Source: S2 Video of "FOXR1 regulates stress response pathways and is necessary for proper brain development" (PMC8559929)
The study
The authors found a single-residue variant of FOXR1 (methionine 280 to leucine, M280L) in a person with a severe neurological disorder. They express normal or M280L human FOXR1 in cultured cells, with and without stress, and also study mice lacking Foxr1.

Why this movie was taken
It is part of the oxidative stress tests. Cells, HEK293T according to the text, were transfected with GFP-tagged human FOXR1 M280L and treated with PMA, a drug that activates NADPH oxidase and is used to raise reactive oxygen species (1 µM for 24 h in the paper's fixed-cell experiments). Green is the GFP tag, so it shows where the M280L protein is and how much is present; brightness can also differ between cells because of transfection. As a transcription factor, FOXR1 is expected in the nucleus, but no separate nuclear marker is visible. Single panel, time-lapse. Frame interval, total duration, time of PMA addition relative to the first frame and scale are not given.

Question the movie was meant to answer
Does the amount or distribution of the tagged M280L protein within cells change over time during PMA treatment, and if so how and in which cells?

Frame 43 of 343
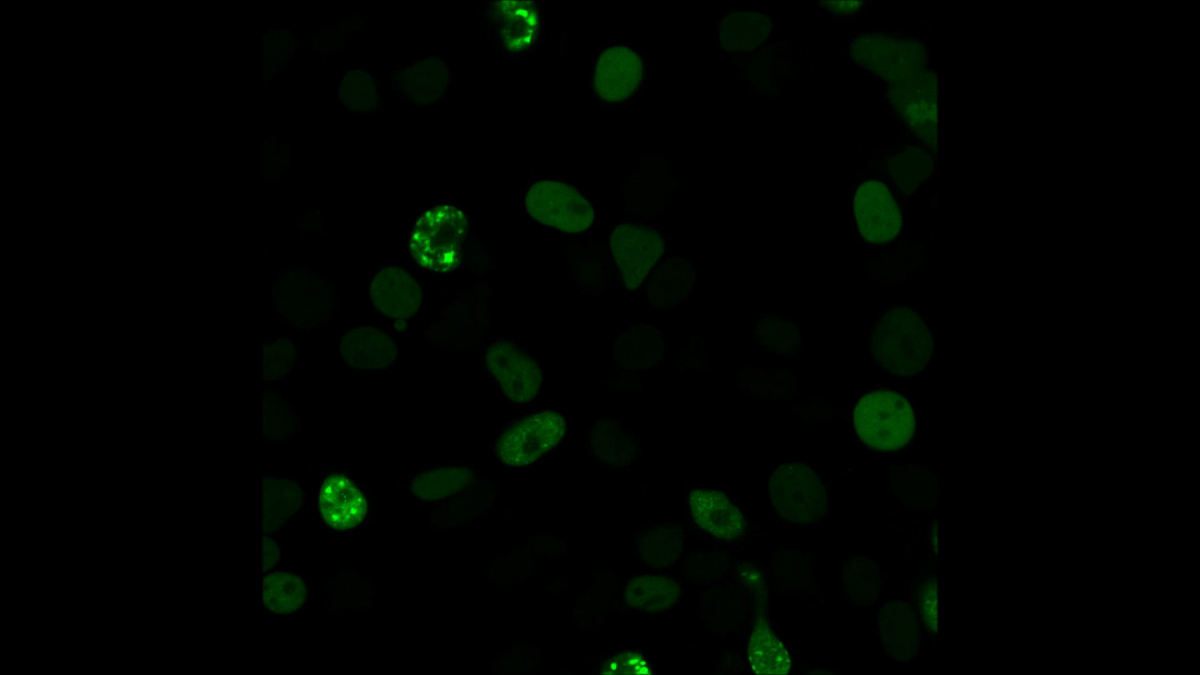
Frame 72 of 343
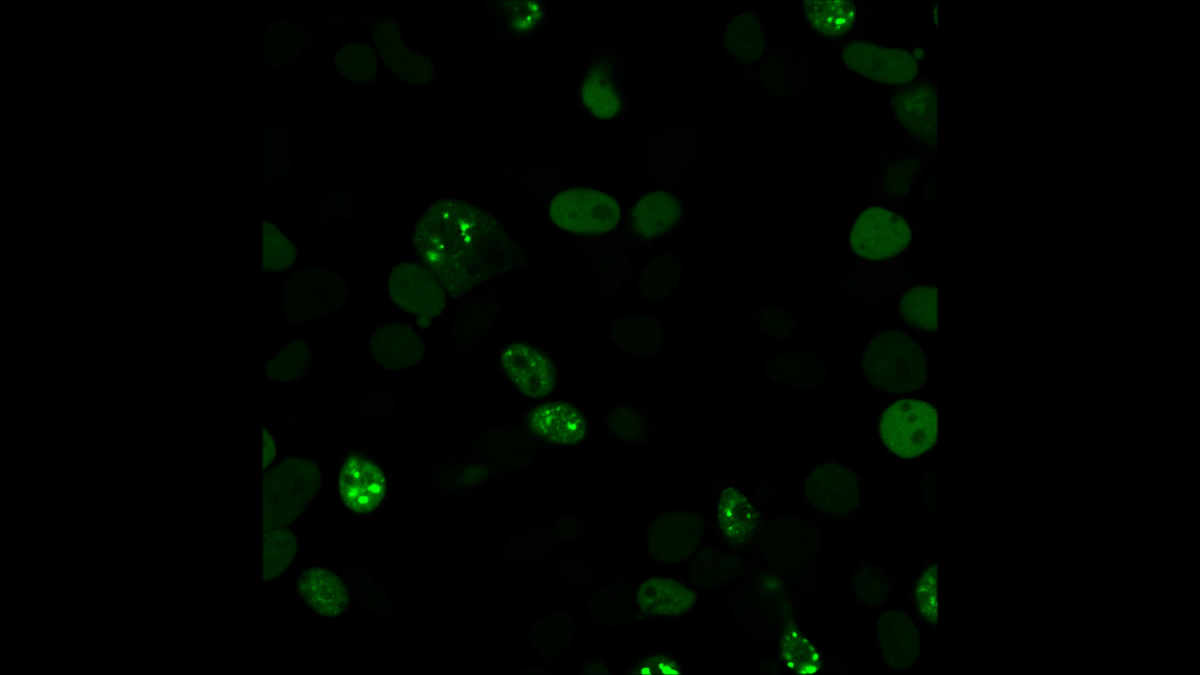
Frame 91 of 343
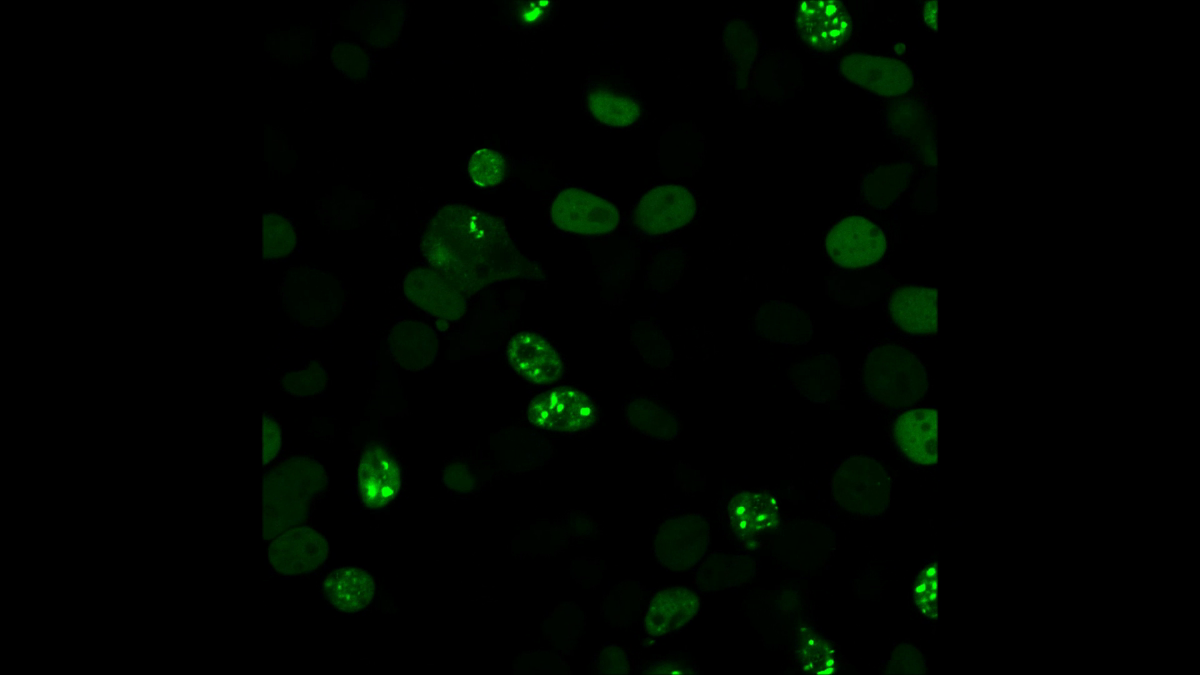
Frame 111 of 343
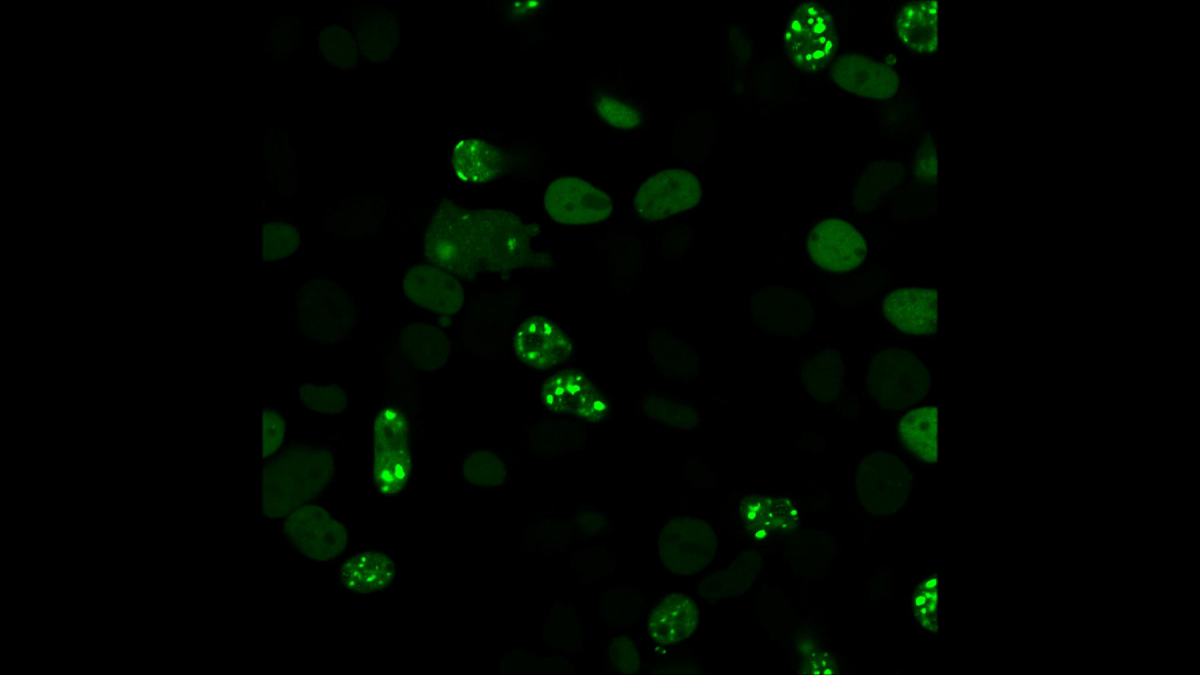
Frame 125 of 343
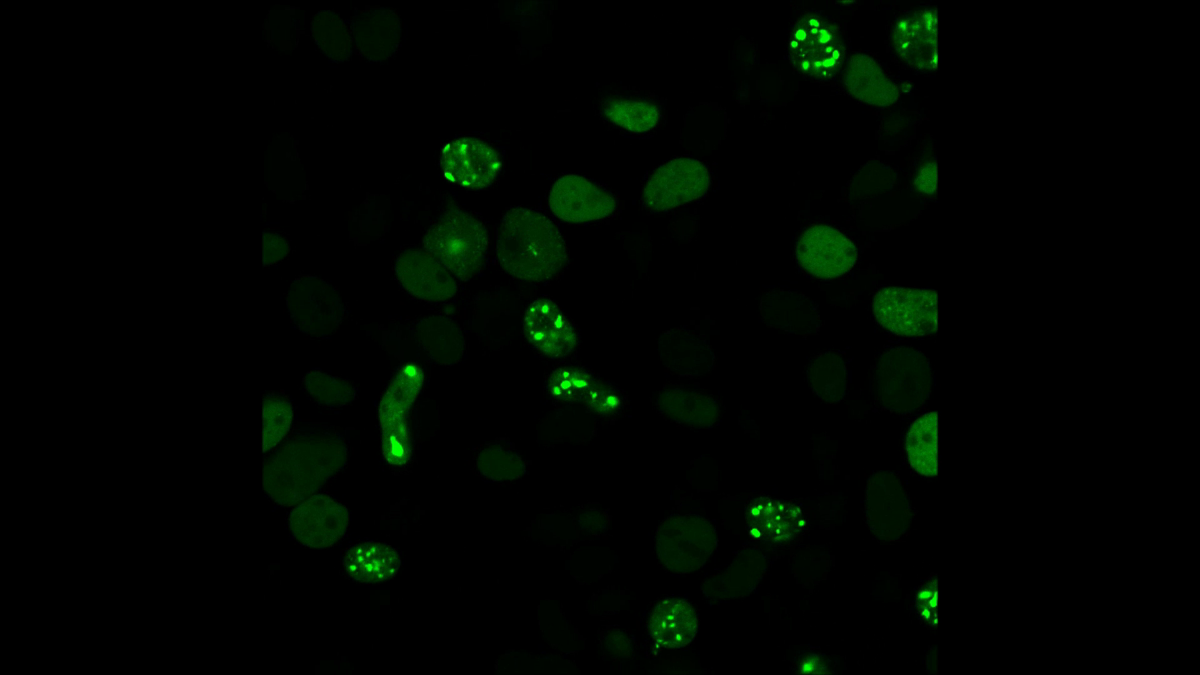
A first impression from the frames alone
Clustered and unclustered cells handle M280L differently at mitosis: chromosome-like retention in one, residual foci in the other. The unclustered upper-right cell keeps M280L on bright threads and a plate-like band after its envelope opens. In the clumped cell, open from about frame 63, no plate ever lights up. It shows only haze and bright foci, and at frame 69 these lie around a darker zone that could be chromosomes excluding M280L. Other forkhead factors such as FoxA1 are known to stay on mitotic chromosomes. My inference is that clustering takes away the chromatin-binding pool, so the foci would be a loss-of-binding state rather than protein concentrated on DNA. Only one cell of each kind divides, and the plate in the clumped cell may simply lie out of plane.

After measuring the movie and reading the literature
Mutant FOXR1 coats chromosomes in one cell
In the one dividing cell seen with evenly spread mutant FOXR1 the protein appears to coat the chromosomes, while in the one clumped cell seen to divide, with similarly bright loose protein, no coating is visible in the imaged plane; with one cell of each kind and no DNA marker, the cause is untested.

The deciding tests (a DNA marker, z-sections, normal FOXR1) cannot be run on these data, so the cause stays open. What is left is a comparison of one cell with one cell.

At upper right, the one unclustered nucleus seen in mitosis opens at frames 23-28. M280L spills into the cytoplasm, but part stays on threads that gather into a plate by frames 42-57, about twice as bright as the cytosol and unsaturated. Threads becoming a plate are best read as chromosomes, though that is inferred and its anaphase is not seen. Coating is not surprising: M280 lies outside the DNA-binding domain, and many factors, FOXA1 included, do this.

The one clumped cell seen to divide opens at frames 62-66 and cleaves at frames 114-119, about half an hour later if the step is 2.9 min, as inferred from Fig 7C. No plate appears. The zone between its foci matches nearby cytoplasm. A bar detector scoring 1.7-2.1 in the first cell reaches 1.46 before cleavage, and 1.53 at the cleavage site. It skips areas with foci, so a plate beneath them would be missed. The darker patch at frame 69 is real (18 against 28), but a dark centre is visible before opening, which makes it weak evidence for chromosomes.

The observation stands; the interpretation does not follow. The clumped cell's loose protein is about as bright (28-36) as the first cell's cytosol (29-33), so simple depletion is a poor explanation. Either that protein cannot bind (about 25%), or the chromosomes were out of plane, tilted or hidden (about 55%), or the cells differ otherwise. The in-plane division favours a real absence. A blurred left focus, a right focus elongated across the division axis, and foci over the midregion count against it.

The foci's share falls from 0.37 to about 0.1, roughly, because neighbours and defocus affect the total. Foci reach both daughters unequally and clumps return after the nuclei refill, as for ataxin-1 bodies.

In the CO2-stress movie, one clumped nucleus opens and its foci dissolve without cleavage. A thin streak beside its focus makes it ambiguous, so I do not count it as support. The third movie is the same field.

No source passage found discusses mitotic FOXR1, and no opened figure points it out. This is a new case of known behaviour; the contrast is only a lead.

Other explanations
(1) First reader: clustering removes the chromatin-binding pool and foci are a loss-of-binding state. For: no plate (1 of 1), f69 darker zone. Against: similar soluble level to the UR cell; foci share falls and protein re-enters daughter nuclei; one cell against one. About 20-25%.
(2) Out of plane, tilted or masked. For: single section, blurred left focus, foci in the midregion. Against: in-plane anaphase and cytokinesis. About 55%.
(3) Some foci are on chromosomes (overlaps with 2). For: the right focus moves to the right daughter, is elongated across the division axis at t23-t26 and lies at or near the edge of the later nucleus; S1 streak. Against: it is small (67-110 px against about 400 px for the cut UR plate), continuous with earlier clumps, and not detected at t28. About 20%.
(4) UR band is early clumping. Against: GFP released to cytosol, threads becoming an ordered band, only twofold contrast. About 4%.
(5) Display or compression artefact. Against: unsaturated pixels over many distinct images. Below 2%.

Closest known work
Nearest for coating, opened: PMC6353955, live mitotic chromosome binding of 501 factors, 22% enriched, 54% equal, 24% depleted, FOXA1 enriched. Same phenomenon; whether Foxr1 is in its table was not checked.
Nearest for foci, opened: PMC2200796, ataxin-1-GFP bodies fuse before M phase, dissociate in division, go to both daughters and re-form; Q65-GFP aggregates go to one daughter. Same: both daughters, re-forming. Differs: our split is unequal, and the passages read do not deal with chromosome coating.
PMC1750924, opened: HEK293 cells with polyglutamine inclusions enter mitosis; aggresomes go to one daughter. Differs: here both daughters receive foci.
PMC5156526, opened: most factors tested stay on mitotic chromosomes live; Foxo1 and Foxo3a tested.
PMC10250243, opened: HSF1/HSF2 look excluded though their DNA-binding domains can coat; coating and site binding separable.
PMC3600745, abstract only: FoxA1 near-complete mitotic binding.
Left as new: a single example of FOXR1 M280L on mitotic chromosomes, and a one-against-one contrast with a clumped cell. No paper on either was found in the searches.

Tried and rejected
Looked for more mitoses in S2 and S1 (S1 by coarse sheets over most of the field, so brief or dim mitoses may be missed). Candidates at (370,400), (530,530), (430,100) and the dark-barred nucleus at (430,545) show focus drift, clumps with apparent cell loss, or nucleolar clefts, not clear divisions. Tried to show chromosome exclusion in the clumped cell: stripe within spread, detector minima contaminated by foci. Tried S3 as an independent repeat: same field. Dropped: S1 as support for 'no plate', because of its streak, dim haze and lack of cleavage.

